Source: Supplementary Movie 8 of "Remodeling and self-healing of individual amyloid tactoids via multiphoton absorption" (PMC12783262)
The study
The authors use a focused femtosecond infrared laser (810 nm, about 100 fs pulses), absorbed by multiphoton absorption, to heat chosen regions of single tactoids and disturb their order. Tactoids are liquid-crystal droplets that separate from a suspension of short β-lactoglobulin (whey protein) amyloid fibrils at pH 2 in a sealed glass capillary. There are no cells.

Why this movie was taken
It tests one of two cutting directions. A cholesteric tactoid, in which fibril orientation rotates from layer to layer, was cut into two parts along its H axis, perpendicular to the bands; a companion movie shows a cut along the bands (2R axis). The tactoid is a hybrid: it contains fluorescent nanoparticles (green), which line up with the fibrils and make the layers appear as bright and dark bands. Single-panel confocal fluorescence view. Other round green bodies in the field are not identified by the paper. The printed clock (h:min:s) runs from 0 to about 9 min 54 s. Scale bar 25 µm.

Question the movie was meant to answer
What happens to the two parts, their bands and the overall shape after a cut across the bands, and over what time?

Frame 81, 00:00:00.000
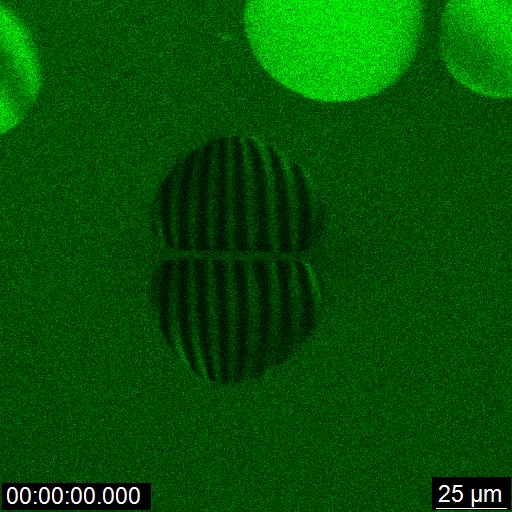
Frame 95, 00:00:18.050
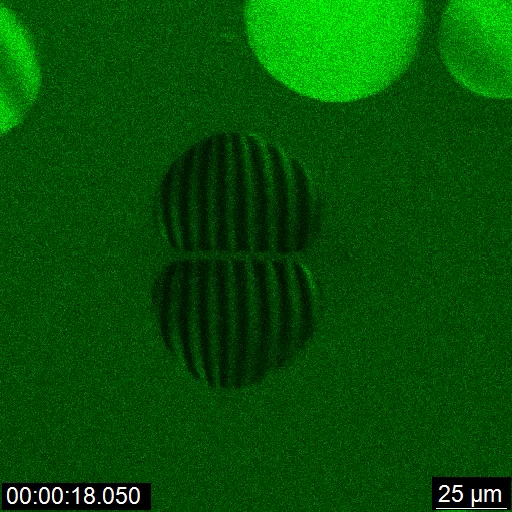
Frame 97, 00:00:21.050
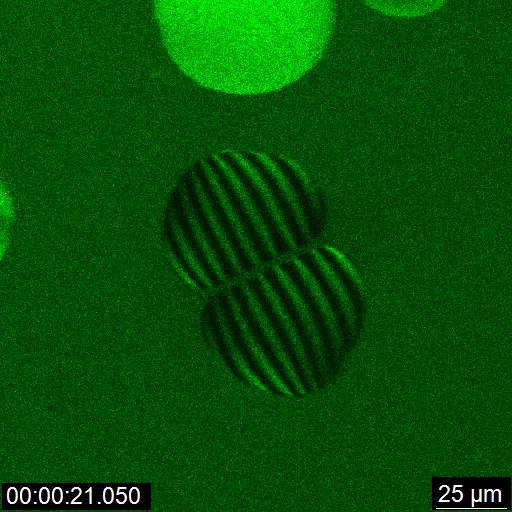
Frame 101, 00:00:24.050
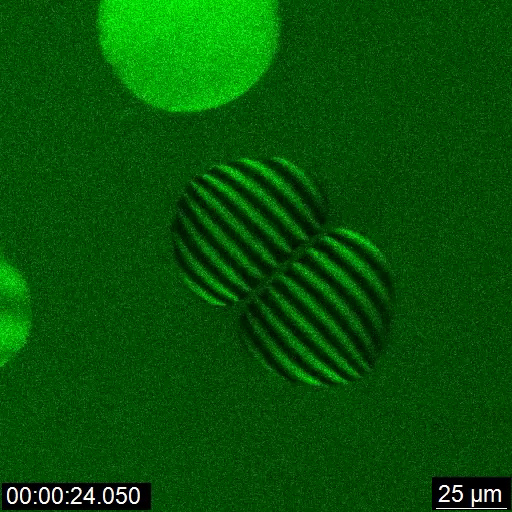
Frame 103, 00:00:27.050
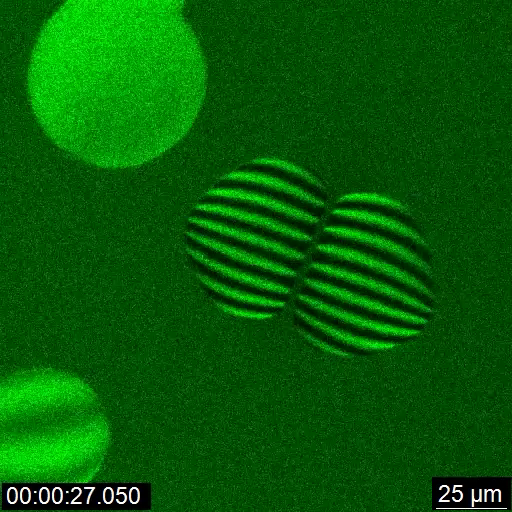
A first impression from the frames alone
The rotation acts as an accidental polarimetry experiment, suggesting little nanoparticle enrichment and only moderate dipole order. Seen: the tactoid is dim with weak bands when its helix axis lies across the image, and becomes progressively brighter and more contrasted after turns totalling about 70 degrees. The notes give mean signals of 0.6 and then 1.3 times the suspension. Inference: a helix excited along its axis should be dim in every layer, whereas one excited across its axis should show strong bands, so polarization near the image horizontal fits. A simple linear-dipole model, c(1-S) = 0.6 and c(1+S/2) = about 1.3, gives c near 1.1 and S near 0.4. This would mean the nanoparticles are hardly concentrated in this tactoid and the early dimness is mostly orientation. The estimate ignores emission polarization, detector offset, display scaling and the remaining tilt. Rotating only the scan direction would not turn the sample relative to a fixed polarization, so the explanation needs physical sample rotation or an altered polarization.

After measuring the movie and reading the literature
Striped droplet brightens as laser polarization turns
When the microscope view was turned by about 67°, one striped protein droplet doubled in brightness, most likely because its light emitters are oriented along the fibrils; the paper plots the same effect in another droplet, and the brightness cannot reliably say how many nanoparticles a droplet holds.

A cholesteric tactoid is a droplet in which fibrils turn about a helix axis. If its emitters lie along the fibrils, light polarized along that axis leaves every layer dim, and light polarized across it lights alternate layers. The first reader proposed that the turn in Movie 8 makes this test by accident, and that it shows little nanoparticle enrichment.

What was not tested comes first. There is one rotated field, one banded tactoid and four angles; no wave plate, bead-free control or metadata. The other movies contain no rotation, and as static comparisons they are mixed.

The observation is real. As the helix swings from 6 to 73° the mean rises from 0.59 to 1.25 times the suspension and bright bands from 0.87 to 2.32, while the suspension stays at 75-77 grey levels. Curved bands repeat the test within one exposure: local brightness rises with local helix angle in 6 of 6 frames (r 0.36-0.98). The one neighbour followed through the turn falls from 2.69 to 2.03, so a gain change is excluded. Early dimness of this tactoid is therefore mostly orientation.

The turn is three steps about one nearly fixed axis. The authors told a referee that they rotate the laser on a Leica SP8, and a POM background that changes on rotation suggests polarization turns too. That is inference.

Against a clean account: bands keep amplitude 0.20 near the minimum. Movie 5, at 2-5°, is brighter than the curve predicts (0.78 vs 0.6) with bands about 20% too strong. Movie 7 has a reversed within-frame trend, and Movie 6 brightens as its angle falls.

The derived numbers are weak. c near 1.1 and S near 0.4 can be reproduced, but the dark floor (0.33) implies S of 0.7-0.8 with c 1.0-1.25. The neighbour's mean of 2.25 exceeds the 1.35-1.7 predicted, so low enrichment cannot be generalised. Nor does the signal demonstrably count beads: bead-free amyloid tactoids show such polarized fluorescence already (PMC11468577).

The paper holds the central effect: Fig 5h-i plots intensity against rotation as an optical switch, and Supp Fig 25 shows it in a bipolar tactoid. Supp Fig 21, on this movie, plots only lengths. No dipole model was found.

Verdict: observation confirmed; polarization account well supported for this tactoid and already in the paper; concentration and order values unsecured. What remains is a doubt, at about one in five, that the bands mainly report oriented, fibril-bound emitters and not layered beads.

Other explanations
1. Gain, power or display change: suspension flat, neighbour falls while tactoid rises. <2%.
2. Focus or tilt change: area 35,552 to 36,033 px through the turn; within-frame rule needs no time. <5% as main cause. A fixed tilt may explain incomplete extinction.
3. Bead density layers (Fig 4a drawing) as the only cause: amplitude/mean falls from 0.67 to 0.37 on turning, which fixed density would not give. <5%. A MIX of density layers and orientation is not excluded: a dark floor and a straight line would also arise if emitters sat only in bright layers. Only the screw symmetry of an ideal helix argues against it (inference). The residual bands here and the strong bands in Movie 5 leave about 30% for some density part.
4. Recovery after the cut: constant for 18 s before and after, jumps only at turns. <2%.
5. Two-photon sin^4 law: not excluded (R² 0.904 vs 0.911); Methods list 561 nm continuous and 780-950 nm fs sources. About 20%.
6. Fibril-bound dye or intrinsic fibril fluorescence instead of intact beads: fits dipole order and c near 1; untested. About 40%.

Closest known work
Nearest: PMC11468577, Plasmonic Amyloid Tactoids (opened in passages). Same: amyloid tactoids, a cholesteric one included, on a Leica SP8; intrinsic fluorescence maximal with excitation parallel to fibrils and minimal across; rotation changes the contrast; 405, 514, 633 nm; gold nanorods concentrate in tactoids. Different: no spherical beads; in the passages read no helix-averaged fit.
PMC11524189 (opened in passages): SHG of cholesteric cellulose nanocrystals, brightest with polarization perpendicular to the helix axis. Same geometry, other contrast and material.
PMC5291309 (search result only): theory of polarized fluorescence in ordered liquid crystals.
Source PMC12783262 (opened): Fig 5h-i.
Left as new: only a calibrated angle curve for one hybrid tactoid and the doubt it casts on bead layering.

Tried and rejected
Extending the amplitude-mean line to other movies: Movie 7 agrees on average (0.96-1.00 vs 0.93-0.97) but its within-frame slopes do not; Movie 6 lies 6-12% below; Movie 5 about 20% above. So the line is claimed for Movie 8 only. Claiming bands as 'almost wholly' orientation: withdrawn, because a phase-locked density part is not excluded. Treating the dark level as constant: it drifts 0.34 to 0.44. Separating sin² from sin^4: not possible. Neighbours as proof of enrichment: unsafe, since their helix direction is inferred and collection differs. Neighbour modulation is only 0.20 in a four-point fit, unexplained.

